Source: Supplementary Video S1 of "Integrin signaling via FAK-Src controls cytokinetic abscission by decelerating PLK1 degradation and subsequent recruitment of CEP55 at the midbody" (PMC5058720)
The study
The authors collect mitotic hTERT-immortalized BJ cells (non-transformed human fibroblasts) by shake-off, re-seed them either on fibronectin or in non-adhesive conditions, and ask which parts of cytokinesis depend on attachment to extracellular matrix.

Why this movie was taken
It is the adherent condition, with no inhibitor, to be compared with cells kept in suspension. A mitotic cell on a fibronectin-coated plate is filmed live by phase contrast with a 40x objective, starting around cleavage furrow formation. Single grey-scale panel, no fluorescent marker. The printed clock runs from 00 to 3:24:32 (read as h:min:s) over 190 frames, so about 65 s per frame on average; the methods state 2-minute intervals for 5 hours, which does not match. A scale bar is drawn, but its length is not given.

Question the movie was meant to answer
How does cytokinesis proceed in a fibroblast that can attach to fibronectin, how far does it get, and when?

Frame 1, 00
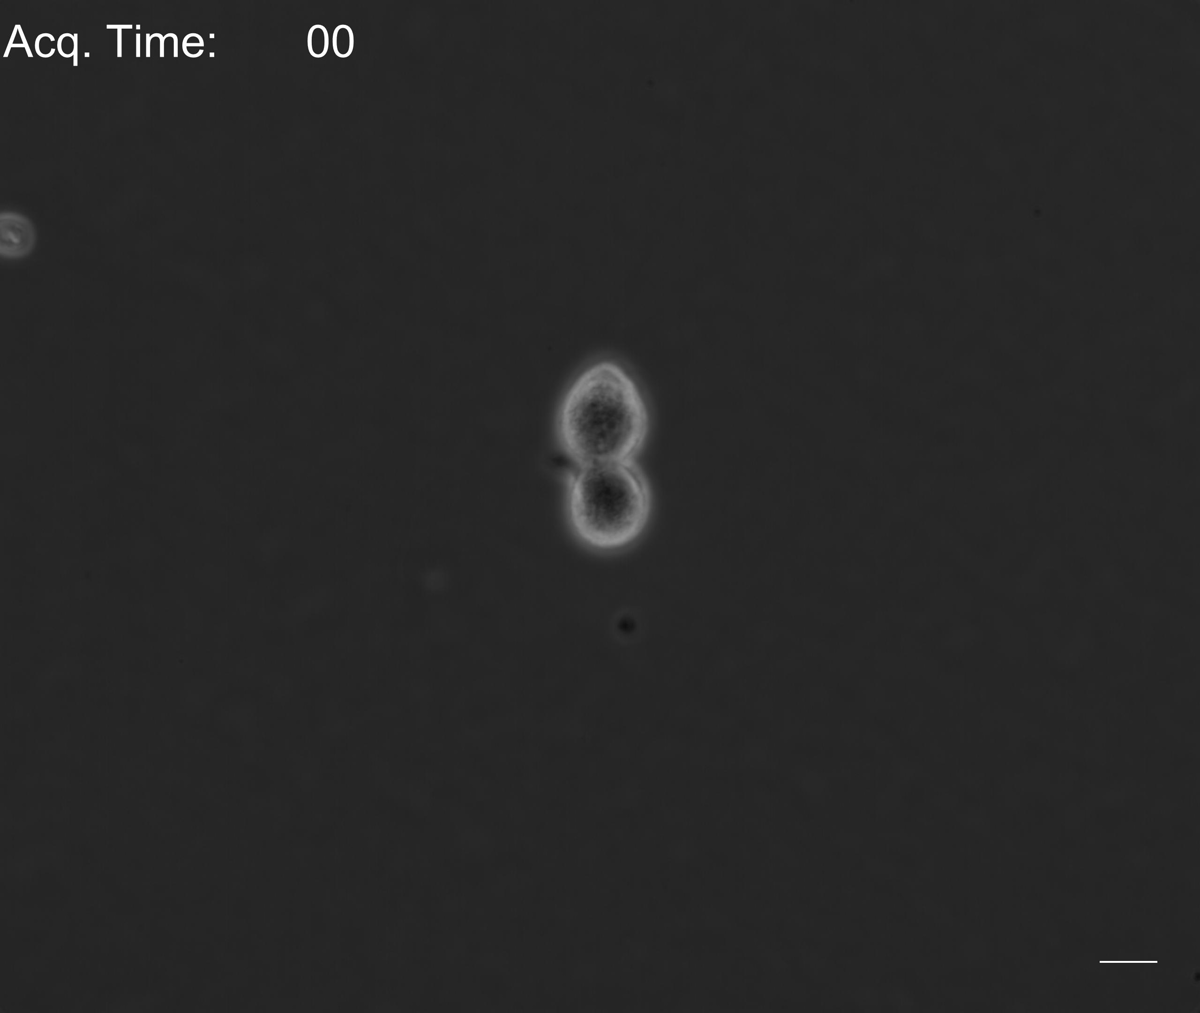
This is a human fibroblast splitting in two after shake-off and re-seeding on fibronectin. In animal cells generally, the anaphase spindle activates RhoA at the equator, where an actin-myosin II ring pulls the membrane inward until only a thin intercellular bridge, packed with midzone microtubules around the midbody, joins the daughters. ESCRT-III later cuts that bridge. Meanwhile, as mitotic kinase activity falls, integrins can re-engage fibronectin, build focal adhesions and let the daughters spread and pull apart. The experiment asks which of these steps need that attachment; this untreated, adherent cell sets the reference course and timing.

At clock 00 the cell is already well into furrowing: two rounded daughters meet at a narrow waist, with no elongated bridge between them. Neither has spread; both are compact, with the bright phase rims of thick, rounded cells. A tiny dark tuft beside the waist could be a first ruffle or a bit of debris. One daughter is slightly larger and tapers at its outer pole, which could be a first polar protrusion or a point of attachment, but a single frame cannot tell. Phase contrast shows neither the ring nor integrins, so their activity is inferred, and whether the cytoplasm is still continuous through the waist cannot be judged. The clock counts from this stage, not from anaphase onset.

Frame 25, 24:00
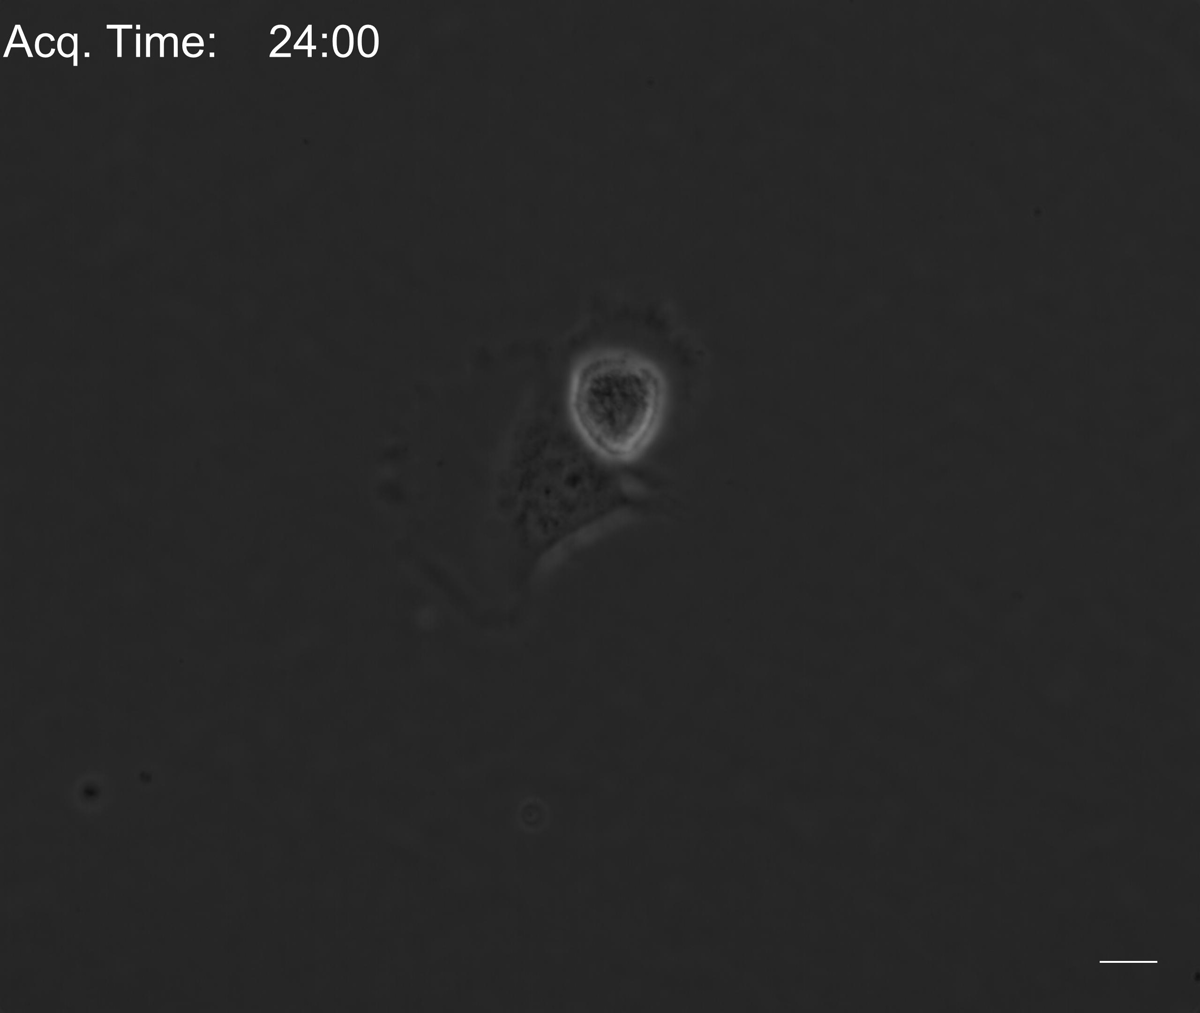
The daughters are re-attaching to fibronectin, but not in step. Protrusion starts at the cleft: the tuft beside the waist grows into a small ruffle by 01:00 and a faint sheet by 05:00, advancing sideways from the division axis while both bodies are still round. The smaller daughter then flattens behind it, losing most of its bright rim between about 04:00 and 08:00 and exposing granular cytoplasm. The sheet widens through 24:00, more slowly after its initial burst, while the opposite margin draws into a smooth concave edge. The advancing front argues against lysis as the cause of the lost brightness. Probably integrin engagement as mitotic kinase activity falls drives Rac- and Arp2/3-dependent actin protrusion, with the concave edge under actomyosin tension between adhesions.

The larger daughter stays thick, its tapered pole rounding off after about 16:00. A ruffle appears at that pole by 21:00, and by 24:00 a thin fringe surrounds its outer side. It may have had less substrate contact earlier. The two remain close together, with no elongated bridge visible, so spreading has begun before any clear separation; abscission cannot be judged.

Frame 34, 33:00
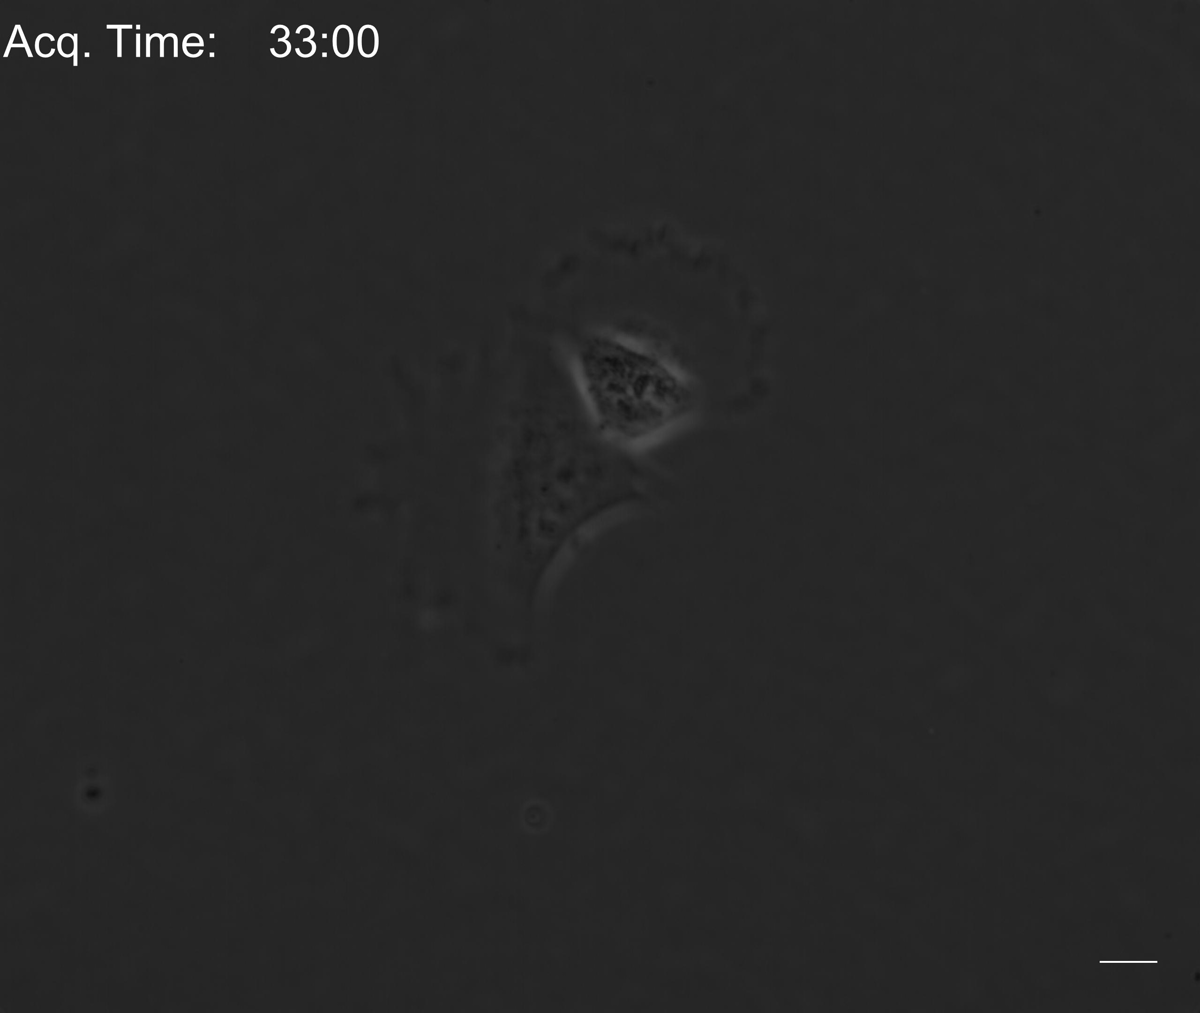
The second, larger daughter now makes its own transition from rounded to spreading, about 20 minutes behind its sister, so the lag was a delay rather than an inability to attach. Its ruffling lamella goes first, fanning away from the sister by roughly one scale bar; outward advance is quickest early, and the fan keeps broadening sideways. The cell body stays round until about 28:00, then turns angular by 32:00–33:00 as its continuous bright rim breaks into straight segments and the cytoplasm thins. This order suggests that actin protrusion gains new fibronectin contacts first, and that adhesions at the corners then take load and flatten the body, probably with falling cortical tension.

The first daughter changes less: its far corner extends and its concave edge deepens, consistent with contractile tension between anchored ends. The cell bodies remain close, with no resolved bridge, so the outward-facing fan could favour later separation, but abscission still cannot be judged.

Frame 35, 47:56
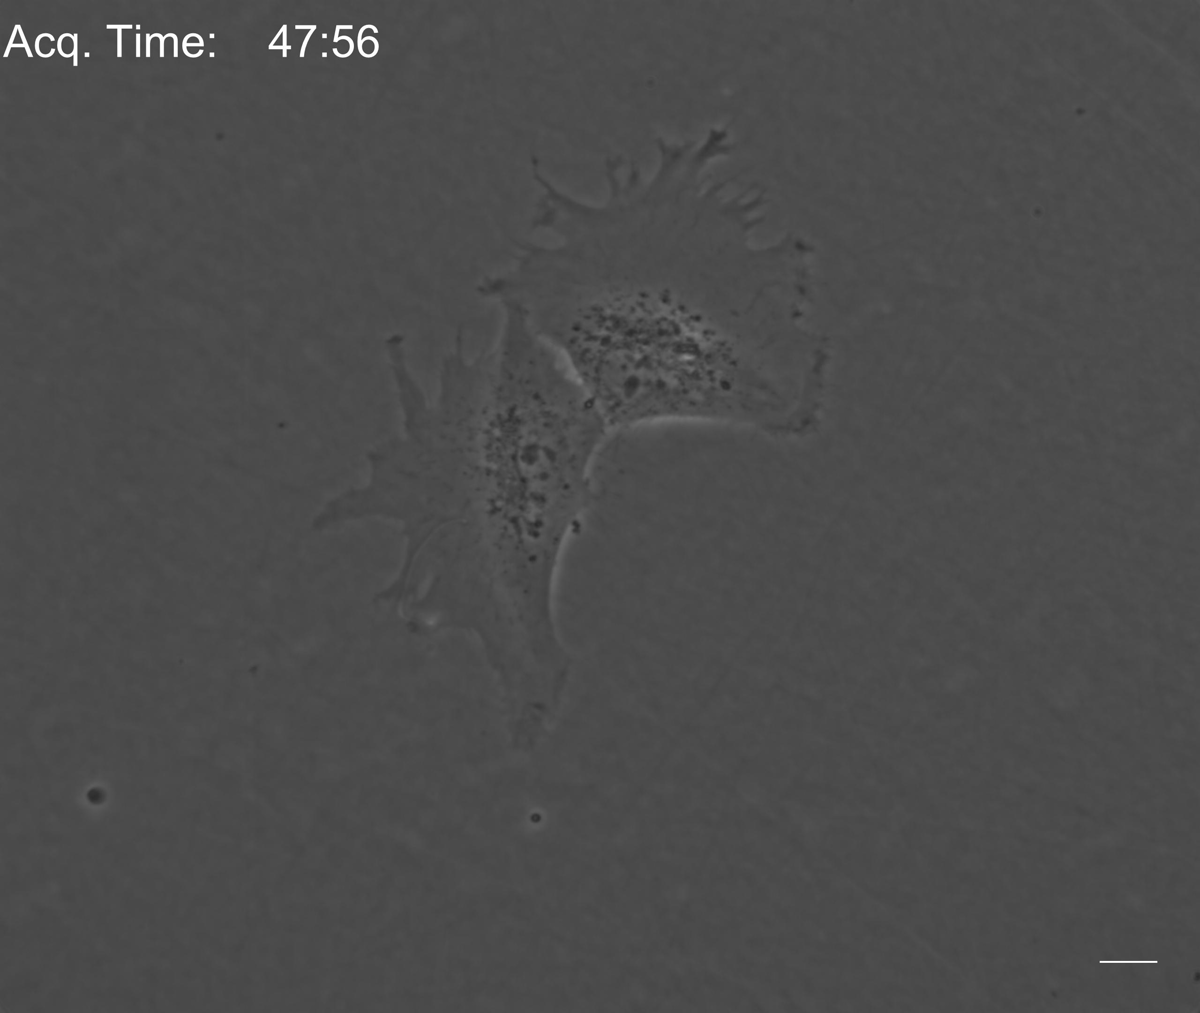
Both daughters are now well-spread fibroblasts, so the second has caught up with its sister. The 15 minutes since 33:00 were not recorded, so only the outcome of this spreading is seen, not its course. The second daughter's body has lost the thick bright facets and flattened into a broad granular zone, while its lamella has advanced nearly two scale bars further outward. The front has changed from an even ruffle to spikes separated by concave arcs, and the first daughter's outer margin looks similar. This suggests that adhesions hold the tips while actomyosin tension or local retraction draws in the edge between them. The first daughter also extends its far pole and withdraws the corner beneath its sister.

The granular centres have moved apart by roughly two-thirds of a scale bar, mostly by opposite-sided spreading, yet the cells still abut. A small phase-dark body on their border could be the midbody, but also a vesicle or debris. Dark, nucleolus-like bodies in both daughters fit reformed nuclei, though the changed illumination and sharper focus may simply reveal them. Abscission remains unproven.

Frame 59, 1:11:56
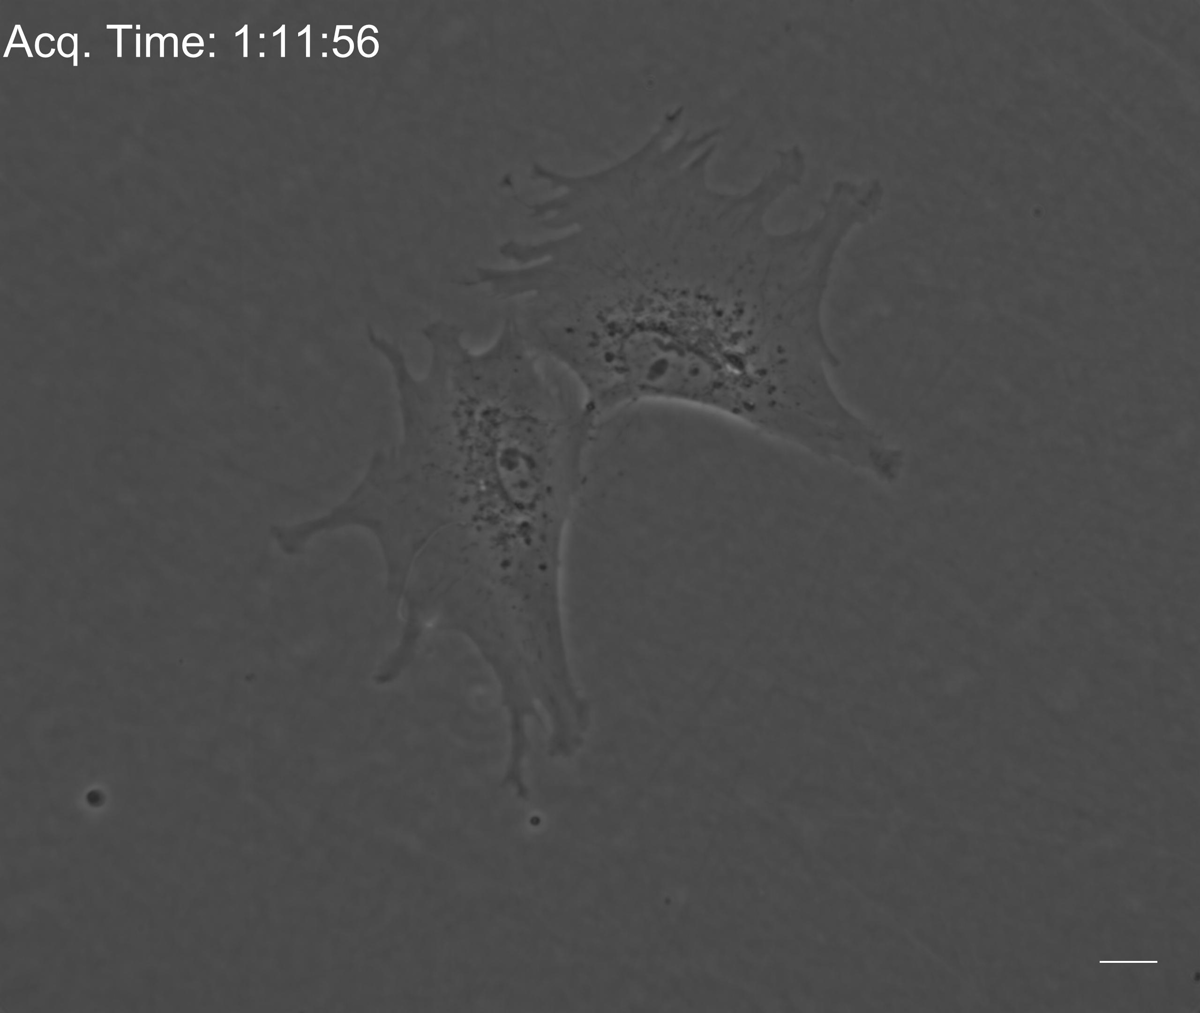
Both daughters are settling into interphase shape while still touching, so adhesion is stretching the pair without yet visibly separating it. The second daughter stops spreading evenly and becomes polygonal: its two outer corners each advance by more than one scale bar, and from about 1:00:00 the ruffled margin between them becomes a smooth concave arc. This suggests protrusion concentrating at adhesive corners, with actomyosin tension shaping the free edge. The first daughter lengthens its outer arms, and its far pole forks by about 1:04:00.

Dark nucleoli now lie within an oval nuclear outline in the first daughter and a fainter one in the second, strengthening the case for nuclear reassembly. The nuclei move apart by just under one scale bar, yet the dark body on the border barely moves, and the second daughter now tapers toward it. That makes a midbody more likely than loose debris, but phase contrast cannot show whether the cytoplasm remains continuous. Abscission remains unproven.

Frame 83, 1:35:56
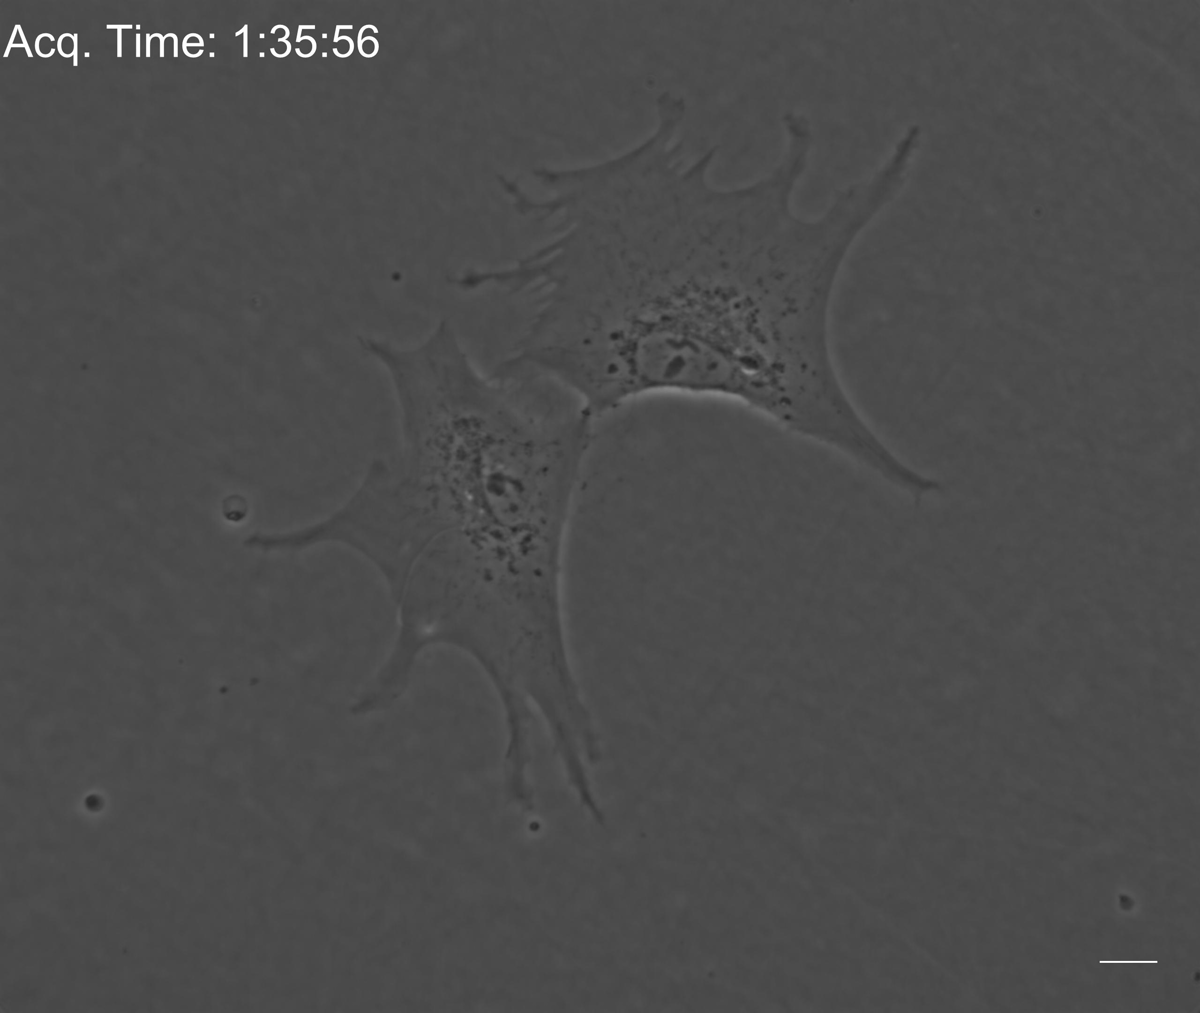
Both daughters are now pulling into arms, and growth is concentrated at their far corners, so adhesion-driven spreading is becoming polarized traction away from the sister. The second daughter's upper far corner advances about one scale bar and thins to a narrow tip; its lower one advances less. The edge between them hardly moves, and the nucleus-side edge draws slightly inward. In the first daughter, one prong of the forked pole lengthens by over one scale bar, mostly before 1:24:00. Probably the tips keep gaining adhesions while actomyosin holds or shortens the edges between them.

On the sister-facing side, the second daughter's margin withdraws between its spikes, leaving some as thin, retraction-fiber-like strands. The outer part of the cleft widens, and the nuclei separate by about half a scale bar. Yet the junction beside the dark body stays put, so the daughters remain in contact there. A persisting midbody bridge would explain this, but so would ordinary adhesion or overlap; abscission remains unproven.

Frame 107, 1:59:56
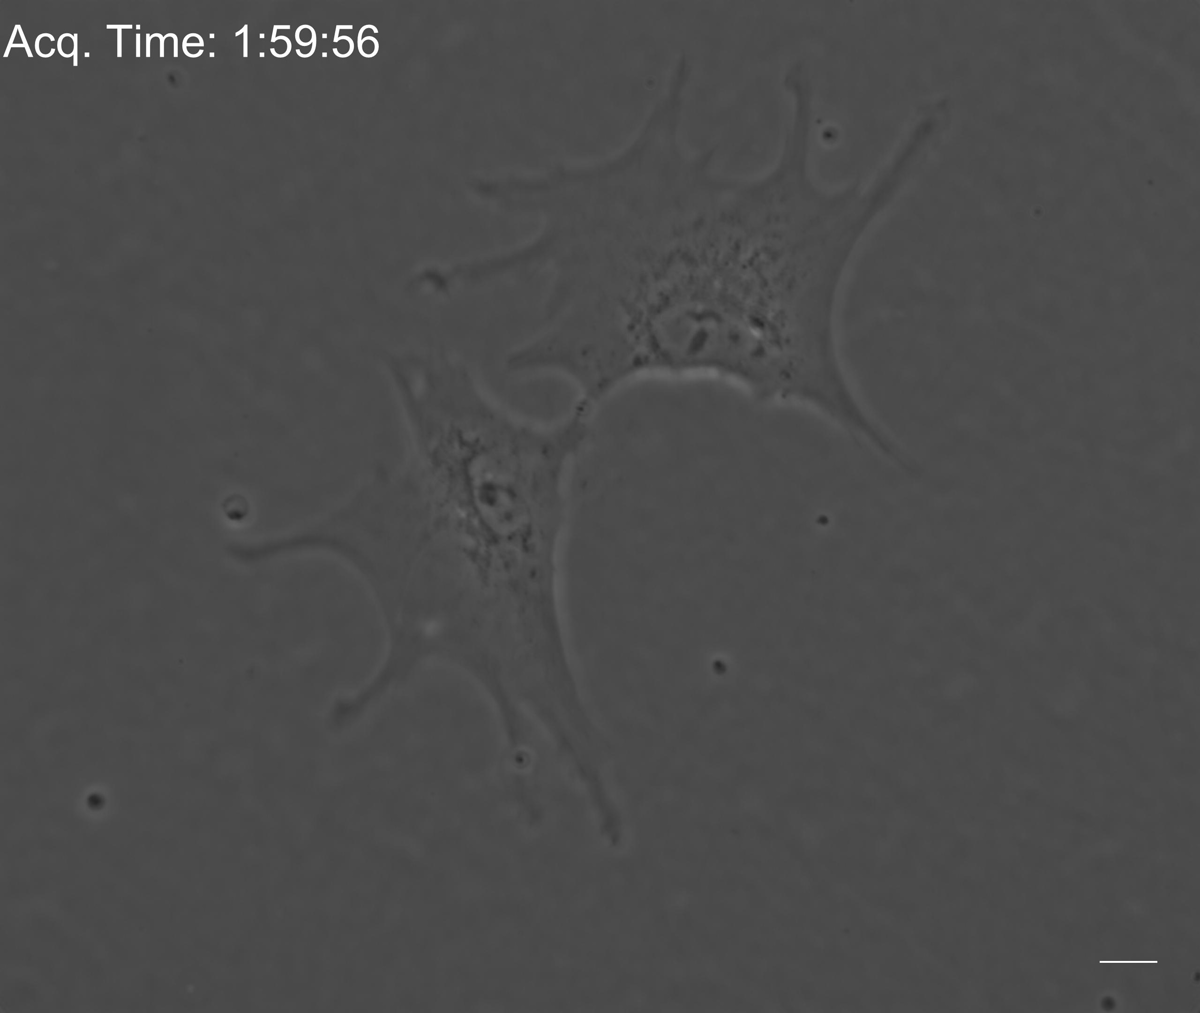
The daughters are peeling apart everywhere except beside the dark body, leaving a narrow neck. The first daughter's sister-facing margin hollows out: a rounded gap is clear by 1:39:56, enlarges and opens outward, and by 1:59:56 is a broad cleft. Losing the surrounding overlap while this point persists strengthens the case for a midbody-containing bridge, though phase contrast cannot exclude a residual adhesion. No cut or recoil is visible, so abscission has not been shown almost two hours after clock 00.

Traction probably drives this clearing. The second daughter's arms mostly lengthen, one by about a scale bar, and its short spikes resolve into fewer, longer arms between smooth arcs. Its nucleus-side edge withdraws and the nuclei separate by about three-quarters of a scale bar, slightly more than in the previous interval. Not every corner holds: its lower far corner and the first daughter's sister-side outer corner both retract, suggesting that some adhesions release as others take load. Softer focus at the end limits judgement of the neck's finest detail.

